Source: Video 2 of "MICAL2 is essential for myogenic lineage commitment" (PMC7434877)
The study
The authors follow MICAL2, an enzyme that oxidises actin and promotes filament disassembly, as mouse stem and progenitor cells are turned into skeletal, smooth and cardiac muscle, and they lower or raise its level to test what it does.

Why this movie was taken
Mouse embryonic stem cells were transduced with a retroviral vector to overexpress Mical2 stably. This file shows line #6 at day 11 of cardiac differentiation (hanging-drop embryoid bodies, then suspension, then attached culture on gelatin). Companion movies show a second overexpressing line (#5) and a Sham (eGFP vector) control. The legend says six independent clones were each recorded for 60 s to measure beats per minute. The first and last frames show different fields, so the file may join several recordings; this is not stated. The image looks like plain transmitted light, with no marker described. No clock or scale bar is visible in these frames; 'clideo.com' is a video-editor watermark and the black side bars are padding.

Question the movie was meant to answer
Do the cells in each field contract, where, and how often?

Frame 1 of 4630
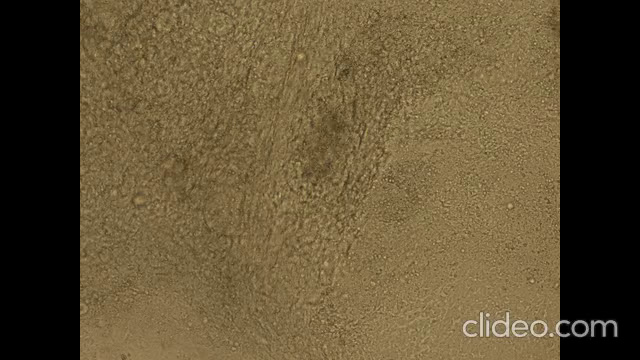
By day 11, this Mical2-overexpressing embryoid body has attached to gelatin and spread into a multilayered outgrowth, the setting in which embryonic stem cells can produce beating cardiomyocytes among many non-muscle cells. A dense ridge of elongated, roughly parallel cells runs between a thick, crowded region and a thinner, granular sheet. The darkest patches within the ridge are probably where cells pile up and scatter or absorb more light, perhaps remnants of the original aggregate. With no marker, shape alone cannot tell cardiomyocytes from fibroblast-like or smooth-muscle-like cells.

In stem-cell-derived cardiomyocytes generally, spontaneous depolarisation admits calcium, sarcoplasmic reticulum release amplifies it, and myosin pulls on sarcomeric actin; gap junctions pass the excitation on, so coupled cells shorten together and tug passive neighbours. MICAL2 oxidises actin and promotes filament disassembly. In other cells its nuclear activity lowers G-actin, freeing the coactivator MRTF-A to drive SRF target genes, many of them muscle genes. Extra MICAL2 might therefore favour cardiac differentiation, or it might disturb the filaments that contraction needs.

Beating area and rate test the functional outcome. One still frame cannot show whether this tissue is contracting, relaxed or quiescent; repeated, reversible displacement in later frames would reveal a beat.

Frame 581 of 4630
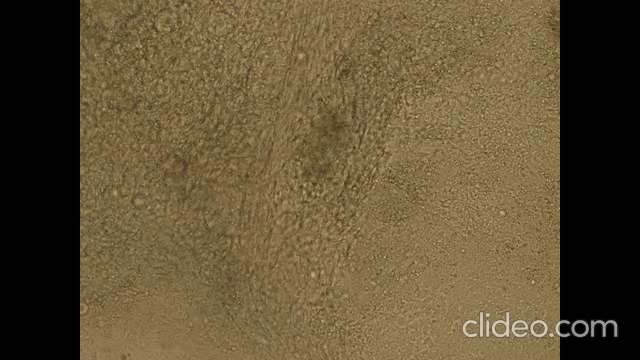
The ridge of aligned cells beats. Between this note's first and last views, tissue at both ends of the ridge is drawn toward the dark core and springs back, on 13 separate occasions in views eight frames apart. Each time the ridge returns to its resting place by the next view or the one after, so this is quick shortening with elastic recovery, not migration or slow traction. The crowded region beside it and the thin sheet hardly move, which rules out movement of the dish, and the inward pull from opposite ends is not what refocusing would give.

This is what coupled cardiomyocytes should do: calcium release lets myosin shorten the sarcomeres, then reuptake and recoil let go. The pull is small, about one per cent averaged over the moving area, probably because attached matrix and non-muscle neighbours resist it.

Observed contractions are often 32 to 40 frames apart, but that is only an upper limit on the interval, because a brief beat can fall between views.

A small bright body over the sheet drifts slowly one way while the tissue beneath stays put. It is probably a loose cell carried by the medium, and such drift is not contraction.

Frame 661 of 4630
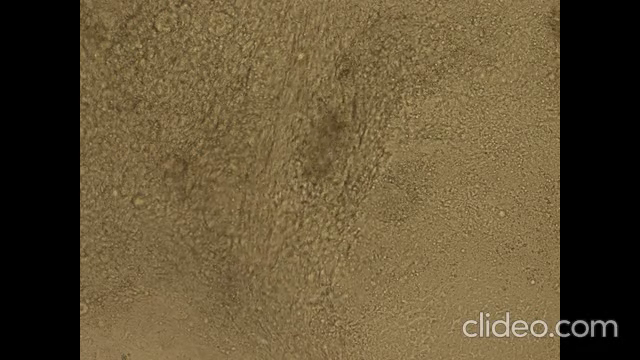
The ridge contracts once more in this interval, about three quarters of the way through. For one view the tissue on both sides of the core moves inward as far as in the strongest earlier beats, and it is fully relaxed in the views eight frames before and after. The crowded region and the thin sheet stay in register, so the aligned cells, or muscle buried among them, are producing the force.

The ridge looks relaxed in every other view here, including a run of seven before the beat. That could be a real pause, since pacemaking in immature cardiomyocytes can be irregular. It could equally be a steady rhythm whose brief twitches keep falling between views, so the apparent gap does not set a rate.

The loose body noted over the sheet now hardly moves; it may have settled or the medium may have slowed. Beating here shows that cardiac differentiation reached a contractile stage in this overexpressing tissue; it does not show whether extra MICAL2 helped.

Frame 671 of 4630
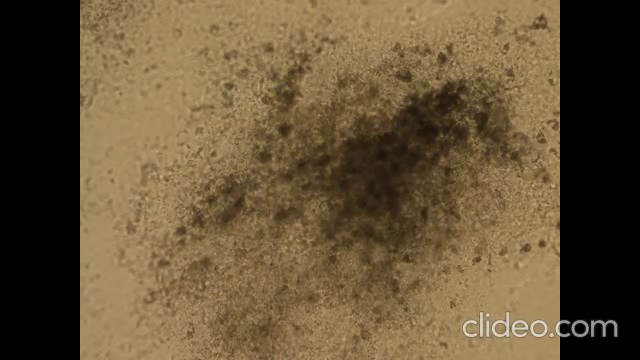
The culture did not transform here: the film cuts to another field, supporting the idea that several recordings are joined. Whether it is another clone, or another part of the same one, is not shown.

This tissue is built differently. A dense, opaque mass, probably the thick remnant of an embryoid body, grades into a thinner granular outgrowth scattered with dark, rounded bodies. Those may be small cell clumps, or dying cells and debris shed from the aggregate, whose crowded interior often gets too little oxygen and nutrient. Opacity reports thickness, not cardiac identity, though in such cultures beating foci often lie in or beside these mounds.

After the cut, the core, its side lobes and the row of dark bodies near the lower margin hold the same spacing, so no contraction is evident. This stretch is only a few frames, easily shorter than the pause between beats, so it cannot show that the tissue is quiescent. The motionless margin is a useful reference for later inward tugs.

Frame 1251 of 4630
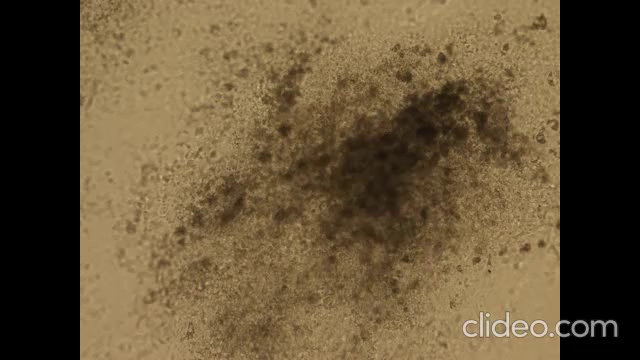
The opaque aggregate beats. About a dozen times in this interval, in views eight frames apart, clumps and granular tissue around the core are drawn toward it and then released. The pull comes from several sides at once: tissue along the upper edge, the strand toward the side lobe and the row of dark bodies at the lower margin all move inward, the margin less than the upper edge. Each is back in place by the next view. Movement that converges from opposite sides and reverses this fast is not focus, compression or dish drift.

Coupled cardiomyocytes in or around the dense mass probably supply the force, with the dark bodies carried passively as cargo. The core itself is too opaque to show texture, so the movement reports where tissue is pulled, not exactly where the muscle lies.

Between beats the aggregate keeps its architecture, so the shortening leaves no lasting change. The observed contractions are unevenly spaced, but brief beats can fall between views, so this does not establish an irregular rhythm or a rate.

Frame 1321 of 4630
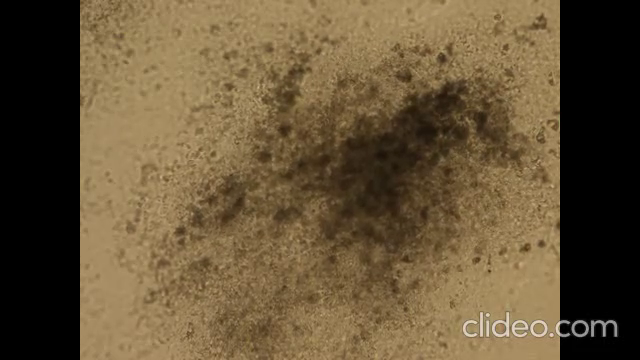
The aggregate makes two smaller pulls early in this shorter stretch, 16 frames apart. In each, the tissue around the core moves inward in the same pattern as the stronger beats seen before, but only about 40 per cent as far, and it is relaxed in the views between and after.

The smaller size may mean that each view caught the tissue partway through shortening or relaxing. Weaker beats, with less calcium released or fewer cells recruited, would look the same. The matching pattern favours the same contracting tissue and not a new focus.

After these two pulls, the tissue stays at rest in the remaining six views. With views eight frames apart, a rhythm close to a multiple of that spacing could hide between them, so this may not be a true pause and the rate remains open.

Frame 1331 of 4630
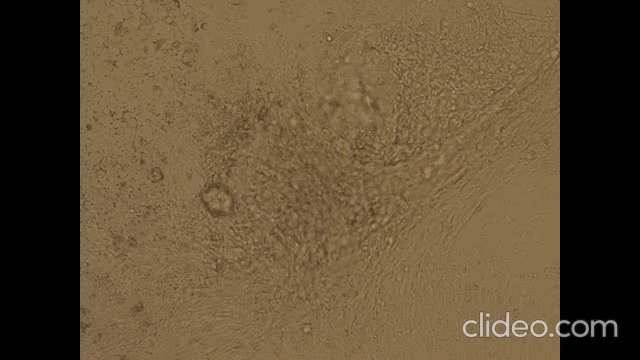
The film cuts again, so the opaque aggregate did not disperse; this is a third field. The two completed segments ran for nearly the same number of frames, which strengthens the idea that separate recordings were joined, though which clone this is remains unknown.

Here the outgrowth has spread thinner: a low mound of crowded, rounded cells grades on one flank into long, parallel cells bordering a smooth area, either bare gelatin or very flat cells. Such alignment usually develops as spreading cells pull on their neighbours and matrix, and fibroblast-like, smooth-muscle-like or cardiac cells could all adopt it. The blurred patch within the mound is probably raised tissue above focus, and the thick-walled ring on the opposite side may be a small hollow cell cluster or debris.

Only a few frames follow the cut, so beating cannot be judged. Thinner tissue should reveal contraction better: the ring and the aligned cells offer landmarks for a rhythmic tug.

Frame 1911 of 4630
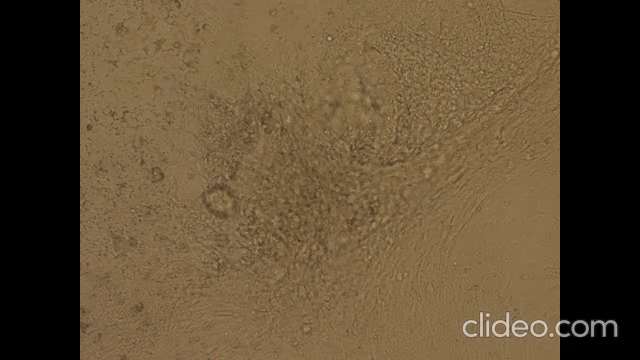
The mound beats repeatedly, and the thick-walled ring reports it. In at least seven episodes the crowded cells are drawn toward the mound's middle and then released. In the stronger ones the ring is pulled toward them by about two pixels, roughly a fifteenth of its own width, and returns to the same resting place. The bright body above the mound hardly moves, so this is tissue shortening and not the dish.

The contraction comes in two forms. In some views only the central cells move, nearly as far as at full contraction, while the ring and the elongated strand of cells on the opposite side barely follow. In others all of them are drawn in. A wave spreading outward from the core through gap junctions would give this, with the partial views caught early; so might an independent core that only sometimes recruits its surroundings.

Episodes are often about 70 to 100 frames apart, and some last several successive views. A single twitch need not last that long: if the beat period is close to the eight-frame spacing of these views, successive views sample slowly shifting phases of many quick beats. The rate therefore stays open.

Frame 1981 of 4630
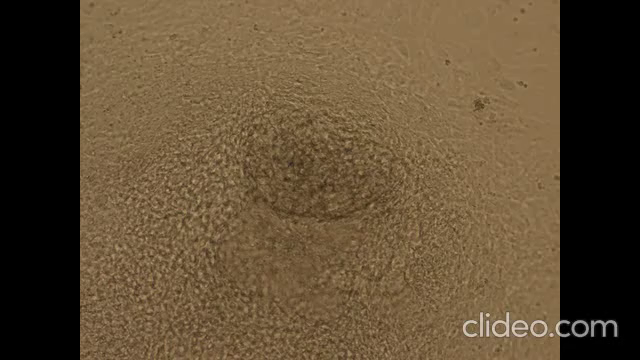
The third outgrowth relaxes, contracts fully again, and relaxes once more before its recording ends. The ring, drawn toward the crowded cells at the start of this interval, is back at rest eight frames later, displaced again by the same amount after another eight, and then released. The central cells and the strand opposite move with it each time, while the bright body above the mound hardly shifts. Two equal pulls with full recovery between them fit repeated calcium-triggered shortening and elastic recoil, and exclude slow traction by fibroblast-like cells.

The later views of this field are all relaxed, over some forty frames. This may be a pause, or quick beats may be falling between views, so the spacing of these two pulls cannot be read as the rate.

The film then cuts to a fourth field, again after roughly 660 frames. A dense oval mound, sharply bounded on one side and probably the embryoid body's remnant, sits among crowded, rounded cells that flatten outward into long cells wrapping around it. One view cannot show beating, but the sharp rim would make a good marker for it.

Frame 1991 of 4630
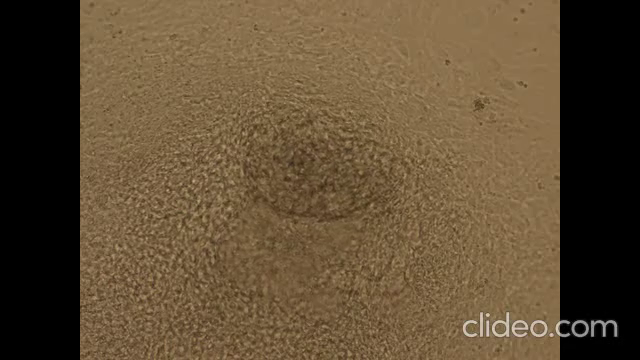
The mound shows no measurable shortening over these ten frames. Its sharp lower rim, the dark specks inside it and the loose clumps on the thin sheet beside it all keep their spacing, and the long cells wrapping the far side are not drawn inward.

The mound's cells do change in contrast: its outline softens on the flank toward the thin sheet, and a patch near its centre darkens. A contraction that thickens the tissue could lift cells through focus this way, and cardiomyocytes deep in a thick, anchored mound might move it more up and down than sideways. But image compression settling after the cut could produce the same patchy change, so this is not yet a beat.

If playback is near 30 frames per second, which is not stated, the interval is about a third of a second, roughly one twitch or the pause between two. Repeated softening and sharpening of this flank, with movement of the rim, would be stronger evidence.

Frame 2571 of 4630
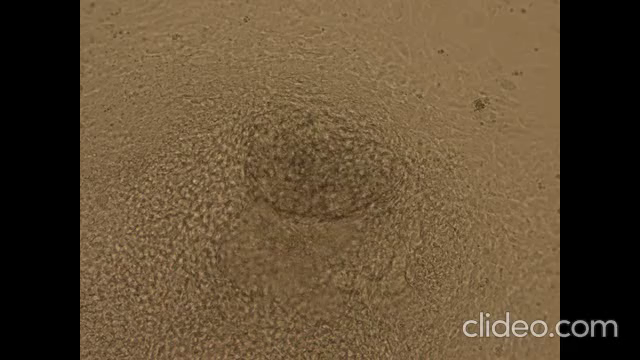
The mound contracts and relaxes repeatedly. In about 16 separate episodes its lower rim and the tissue on its other sides move toward the middle, the centre darkens, and everything returns to the same resting place, usually by the next view. The large clump on the thin sheet makes no such movement, so neither the camera nor settling compression explains it.

Coupled cardiomyocytes shortening inside the mound would draw its edges in and thicken it, lifting cells through focus. The pull does not stop at the sharp rim. Cells just outside move almost as far as those at the edge, displacement falls by about half near one and three quarter times the mound's radius, and it is almost gone beyond twice the radius. The surrounding cells may be passive and dragged by shared matrix, or some may be muscle too; the smooth fall-off suits passive dragging.

Observed contractions are often 24 to 32 frames apart, but a brief beat can fall between views, so the true interval may be shorter. One beating field does not show what extra MICAL2 does.

Small specks drift together over the sheet, probably carried by medium.

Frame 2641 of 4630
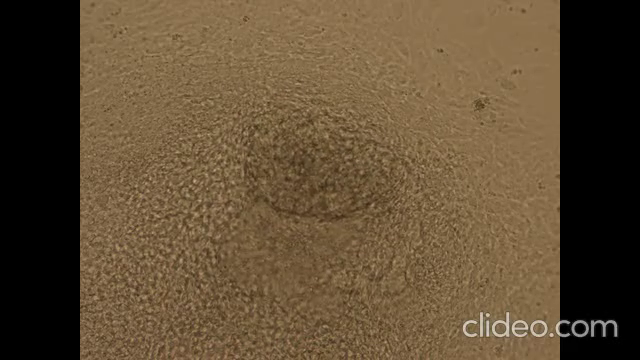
The mound goes through two more contraction-relaxation cycles, which strengthens the case for beating cardiomyocytes. Twice, about 23 frames apart, the lower rim is drawn inward, the flank toward the crowded cells blurs and the interior darkens. In the second excursion the opposite upper edge also sharpens into an arc. Each time the mound is back to its granular, crisp-rimmed state within about a dozen frames, while the clump on the thin sheet stays put. Such quick recovery fits calcium-triggered shortening followed by calcium reuptake and elastic recoil, and is too fast for crawling or fibroblast traction.

The mound then looks relaxed in the remaining views, including one where a strict 23-frame rhythm would predict another contraction. The beats may be irregular, or brief twitches at a different period may be falling between views, so no rate can be assigned. As before, the pull reaches the ring of cells just outside the rim and fades away from it, so the rim marks a change in tissue thickness more than the limit of the force.

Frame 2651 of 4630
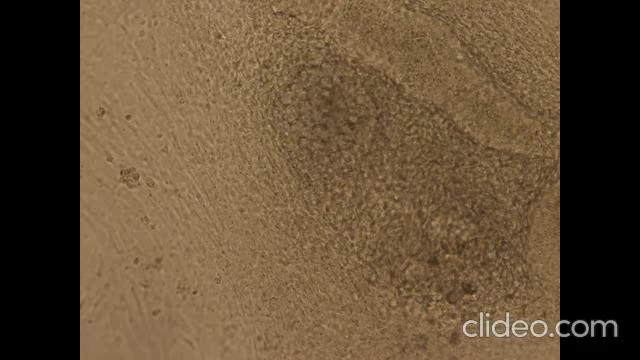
The mound did not change shape here: the recording cuts to a fifth field, again after about 660 frames. This outgrowth is a thick, branching bank of crowded cells, darkest at a rounded swelling that may be an embryoid-body remnant. On one flank the cells thin into long, parallel cells spreading over the gelatin. On the other, the bank ends abruptly along smooth, finely granular areas with dark borders. These may be fluid-filled cysts, common in embryoid bodies, or thin tissue between thicker folds; transmitted light cannot tell which.

Only a few frames follow the cut, so contraction cannot be judged. The sharp border should show a tug well, with the loose clumps on the thin sheet as a stationary reference.

The repeated segment length bears on timing: if each is a full 60 s recording, the earlier 23-frame spacing is about two seconds; at 30 frames per second it is under one. No beating rate is therefore secure.

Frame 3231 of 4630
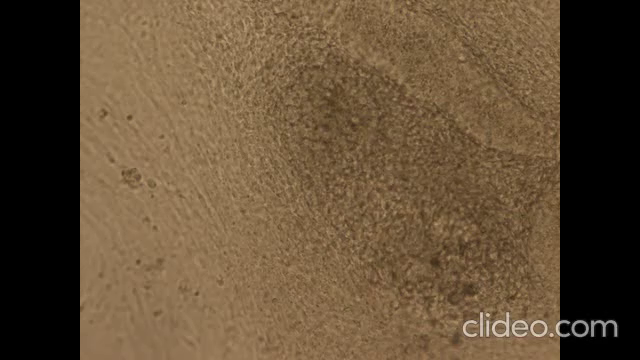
The rounded swelling in the bank beats. About 15 times in this interval its cells are drawn toward its dark core and released, usually within eight frames. The border with the smooth area is tugged inward with them, while the bank's lower end and the long, spread cells on the other flank hardly move. The contracting tissue therefore probably lies in or beside the swelling, and the pull fades along the bank.

The loose clumps on the thin sheet also shift, but differently: they creep steadily one way across the whole interval without reversing, so the dish or camera is drifting slowly beneath the beats. The beats stand out because they point inward from several sides and spring back.

Coupled cardiomyocytes shortening around the core, restrained by anchored neighbours, explain this well. The smooth area's border moves as a passive edge, so the movement does not show what that area is.

Many observed contractions are 24 to 32 frames apart, with longer gaps elsewhere. As in earlier fields, beats can fall between views, so the gaps need not be pauses.

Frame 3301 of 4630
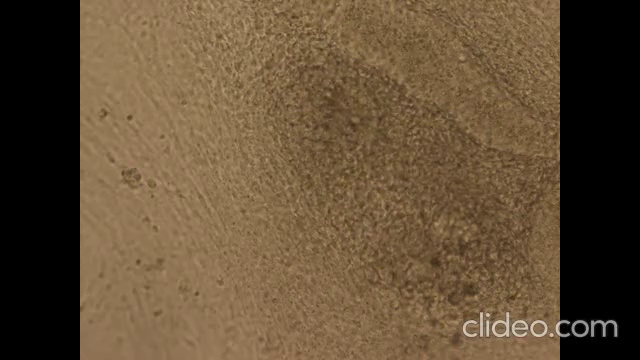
The swelling contracts again early in this interval. For one view its core and the border beside it are pulled inward, at about 60 per cent of the largest earlier excursion, and both are back at rest eight frames later while the loose clumps stay put. This matches the beats already seen here, so the focus is still active; the view may simply have caught it partway through a twitch.

A fainter inward shift later in the interval has a similar pattern but is close to the background variation, so it is only a possible beat. Otherwise the bank is at rest in these views.

The lower end of the bank and the parallel outer cells remain nearly still. Either they lack muscle that is electrically coupled to the swelling, or they are too firmly anchored for its pull to reach them. Transmitted light cannot separate these, and the few contractions caught do not give a rate.

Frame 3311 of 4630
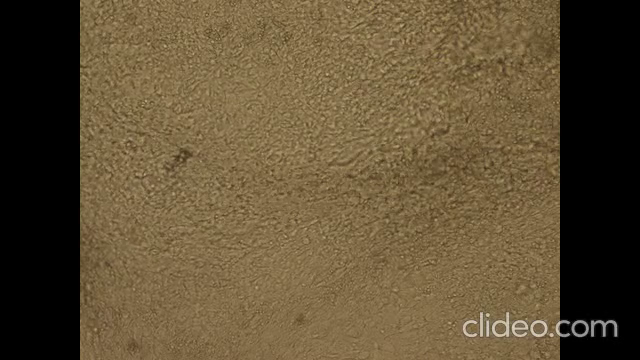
The branching bank did not flatten or disperse: the recording cuts to a sixth field, once more after about 660 frames.

This outgrowth has no opaque mound. Its cells form a nearly continuous sheet, crowded and slightly raised along a broad band, and flatter and more elongated beside it. In the band they line up in gently curving streams, as spreading cells often do when they crowd and pull on shared matrix; cardiac, smooth-muscle-like and fibroblast-like cells could all do this. The dark clump on the sheet is probably loose or dying cells.

Only a few frames follow the cut, and nothing visibly shortens. Because the sheet is thin, coupled cardiomyocytes should show as sideways movement along the streams, less confused with tissue rising through focus.

At this segment length, the file would hold seven recordings, so they may not match the legend's six clones one to one.

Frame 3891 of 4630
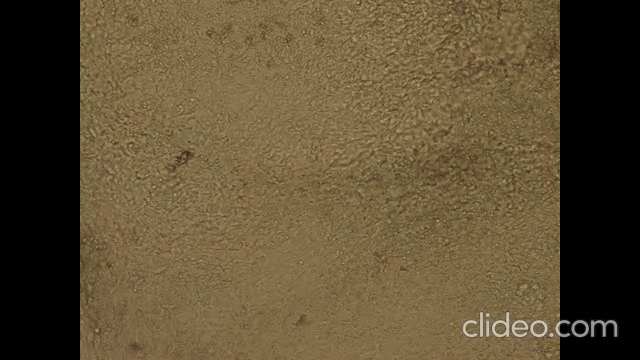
The sheet contracts along its raised band. At least eight times in this interval, cells at both ends of the band are pulled along the streams toward its middle, and the flat cells below are drawn up toward it; the tissue then returns to rest. The moving area is broad, nearly the width of the field, and the dark clump on the sheet is carried a little way and back. Away from the band, the flat sheet and the crowded cells above it move much less.

So a mound is not needed for beating. A thin, aligned layer of coupled cardiomyocytes, or a few strands of them dragging a connected sheet, could pull inward from both ends this way.

Two successive views catch the band contracted, but elsewhere long runs of views are at rest. Beats here may be sparse, or may be brief enough to fall between views, so no rate follows.

One change is gradual and one-way: the flat cells lose about a quarter of their contrast while the loose clump keeps its own. A slow drift in focus explains that better than thinning or loss of cells, and it does not resemble the quick, reversible twitches.

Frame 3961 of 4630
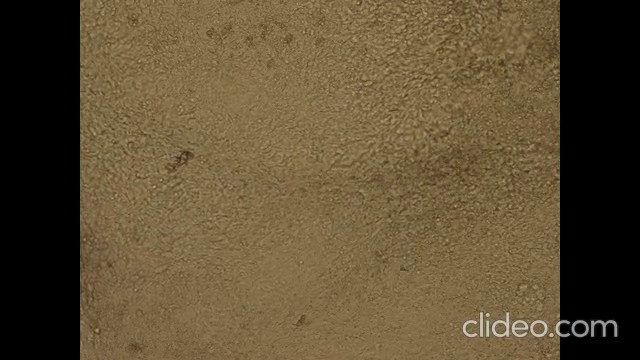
The band contracts again. Early in the interval the streams are drawn toward its middle, about 80 per cent as far as in the largest earlier beat, and they are released by the next view, eight frames later. In the last view the tissue is displaced in the same pattern at about half that maximum, so the recording probably ends during another twitch.

Between these two the sheet stays at rest in five successive views. A long pause is one reading; a quicker rhythm with brief beats falling between views is another. The field's thinness helps here: the same cells move sideways and return, which focus or compression would not produce.

Beating in this overexpressing line therefore spans quite different tissue shapes, from thick aggregates to this flat band. What the fields share is probably a patch of electrically coupled cardiomyocytes, but the movement alone cannot show how many cells are muscle or whether extra MICAL2 changed their number.

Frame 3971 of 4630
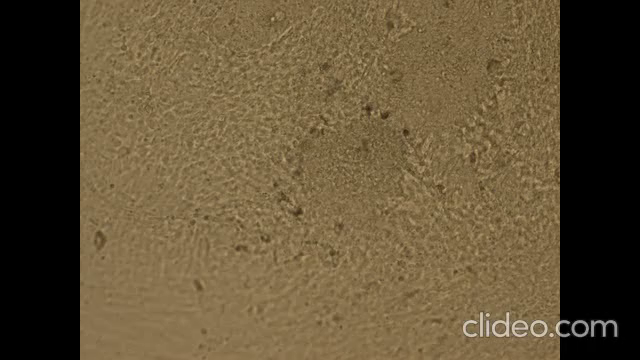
The sheet did not reorganise: the recording cuts to a seventh field, again after about 660 frames. The frames left would hold just this one, as predicted, so the mismatch with the legend's six clones stands.

This outgrowth has no tall, opaque mound. A finely granular, slightly darker patch sits among crowded, rounded cells, which flatten and lengthen toward a smooth outer zone of very thin cells or bare gelatin. The patch may be a compact cell layer, or the flattened base of the embryoid body; a second smooth area beside it, bordered by irregular folds, could be a shallow cyst. Small dark bodies line parts of the patch's edge and are probably dying cells or debris caught where tissue thickness changes.

Only a few frames follow the cut, so contraction cannot be judged. If coupled cardiomyocytes shorten within the patch, the attached dark bodies should draw together and spring back, while separate clumps on the thin sheet stay put.

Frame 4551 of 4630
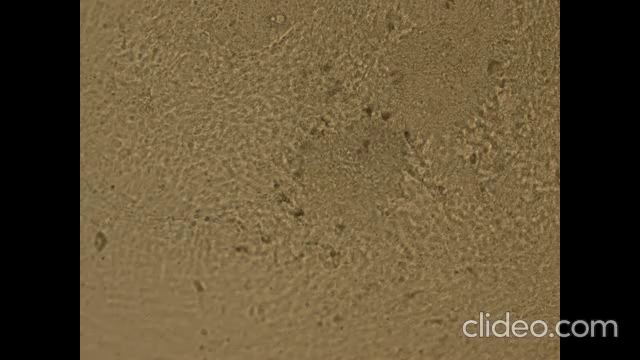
The patch beats strongly and often. In about 18 episodes during this interval the dark bodies along its edge draw together and spring back, which is the sign I proposed for coupled cardiomyocytes. Tissue all around the patch moves toward one central point, by two pixels or more at the edge, while the clumps on the thin outer zone show no such tug. The patch's granules crowd together and darken as its area shrinks.

The pull is nearly the same from every direction, and shortening averages close to two per cent over the moving area, the largest of the seven fields. A compact, well-coupled layer of cardiomyocytes with its cells oriented in many directions would do this. The bodies on the rim are probably passive cargo.

Several contractions last two or three successive views, and the patch is caught contracted in roughly a third of them. It therefore either stays shortened for a larger part of each cycle than tissue in the other fields, or beats at a period that these views sample unevenly.

A slow, one-way drift of under a pixel or so also moves the patch and distant clumps together; that part is the dish or camera.

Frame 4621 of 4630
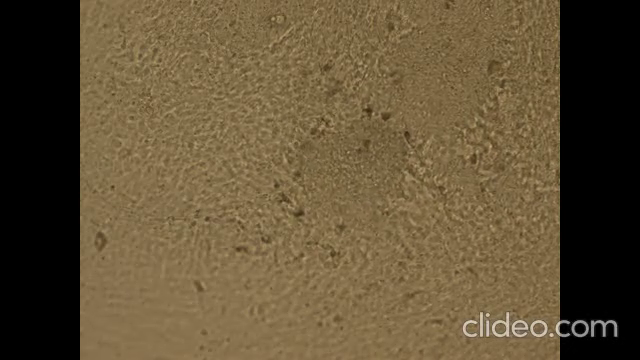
The patch contracts clearly once more. In two successive views in the second half of the interval, the dark bodies along its edge are drawn toward its centre and the granules pack more tightly; eight frames later everything is back at rest. The distant clumps stay put, so this is not the drift seen earlier. The size, about three quarters of the largest earlier pull, and the all-round inward pattern match the beats already seen here.

The patch is at rest in the other views, before and after. That may be a longer pause than before, or beats falling between views.

Near the end of the film, all seven fields have shown reversible, inward shortening, in a ridge, an opaque aggregate, mounds, a thick bank, a thin band and this flat patch. Contractile differentiation in this line thus does not depend on one tissue shape. The fields were recorded as beating clones, so finding beats in every one says nothing about how often beating tissue forms. Judging MICAL2's effect needs continuous counts and the Sham control.

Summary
By day 11, these Mical2-overexpressing embryoid bodies had attached, spread and become contractile. In such cultures generally, cardiomyocytes fire spontaneously: calcium enters, store release amplifies it, myosin shortens sarcomeres, and gap junctions spread the excitation. Calcium reuptake and elastic recoil then restore the tissue.

The film joins seven fields of about 660 frames each, and all seven beat. Tissue is drawn inward and springs back, usually within 8 to 16 frames, while distant clumps or sheets hold still. The ridge (frames 1–661) shortens toward its dark core; the opaque aggregate (665–1321) draws in its margins; the third field's mound (1329–1977) tugs the thick-walled ring. The oval mound (1985–2641), the rounded swelling of the branching bank (2649–3305) and the raised band of the thin sheet (3313–3961) pull toward their middles. The granular patch (3969–4625) contracts most strongly and from all sides. Average shortening is only one to two per cent, probably because anchored neighbours and matrix resist it.

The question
Do they contract, and where: yes, in every field. The moving area covers roughly a fifth to nearly half of the part measured, and its surroundings move little.

How often: recurrently, but the rate is not fixed. In views eight frames apart, tissue was caught contracted in 11 to 30 of 82 or 83 views per field. In the first four fields the timing repeats, at about 36, 17, 91 and 26 frames. Views this far apart fit faster rhythms equally well, near 10, 15, 9 and 12 frames. If each segment is the legend's 60 s recording (about 11 frames per second), these are about 18, 39, 7 and 25 beats per minute, or 64, 43, 75 and 57. Control mouse stem-cell-derived cardiomyocytes elsewhere beat about 43 times per minute (PMC4575154). The frame rate is not confirmed: the line #5 file has segments 1.5 times as long.

MICAL2's effect: not answered. The legend says beating clones were recorded, and Sham and line #5 fields beat too.

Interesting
1. In the third field, the mound's centre sometimes moves nearly as far as at full contraction while the ring and opposite strand barely follow (as at 1441–1457); at other times all are pulled (1377, 1545, 1809, 1913). Excitation may spread outward, with partial views caught early, or the core may sometimes beat alone. I am confident of the two patterns, not their cause. Fast calcium imaging with connexin 43 staining would separate these.

2. In the fourth field the pull passes the sharp rim and fades by about twice the mound's radius. Passive cells dragged by shared matrix would give this gradient; cardiomyocytes outside the rim could too. Confidence in the gradient is high, in passivity moderate. Troponin T staining of the same field, or cutting around the rim, would test it.

3. Fields of one line contract with different geometry: along a ridge or band in the first and sixth, toward a point in the seventh. Cardiomyocyte alignment and tissue thickness could set this, or uneven Mical2 expression could. Confidence in the cause is low. Mapping movement across whole wells, blind to line, then staining for sarcomeres, MICAL2 and nuclear MRTF-A would test it.

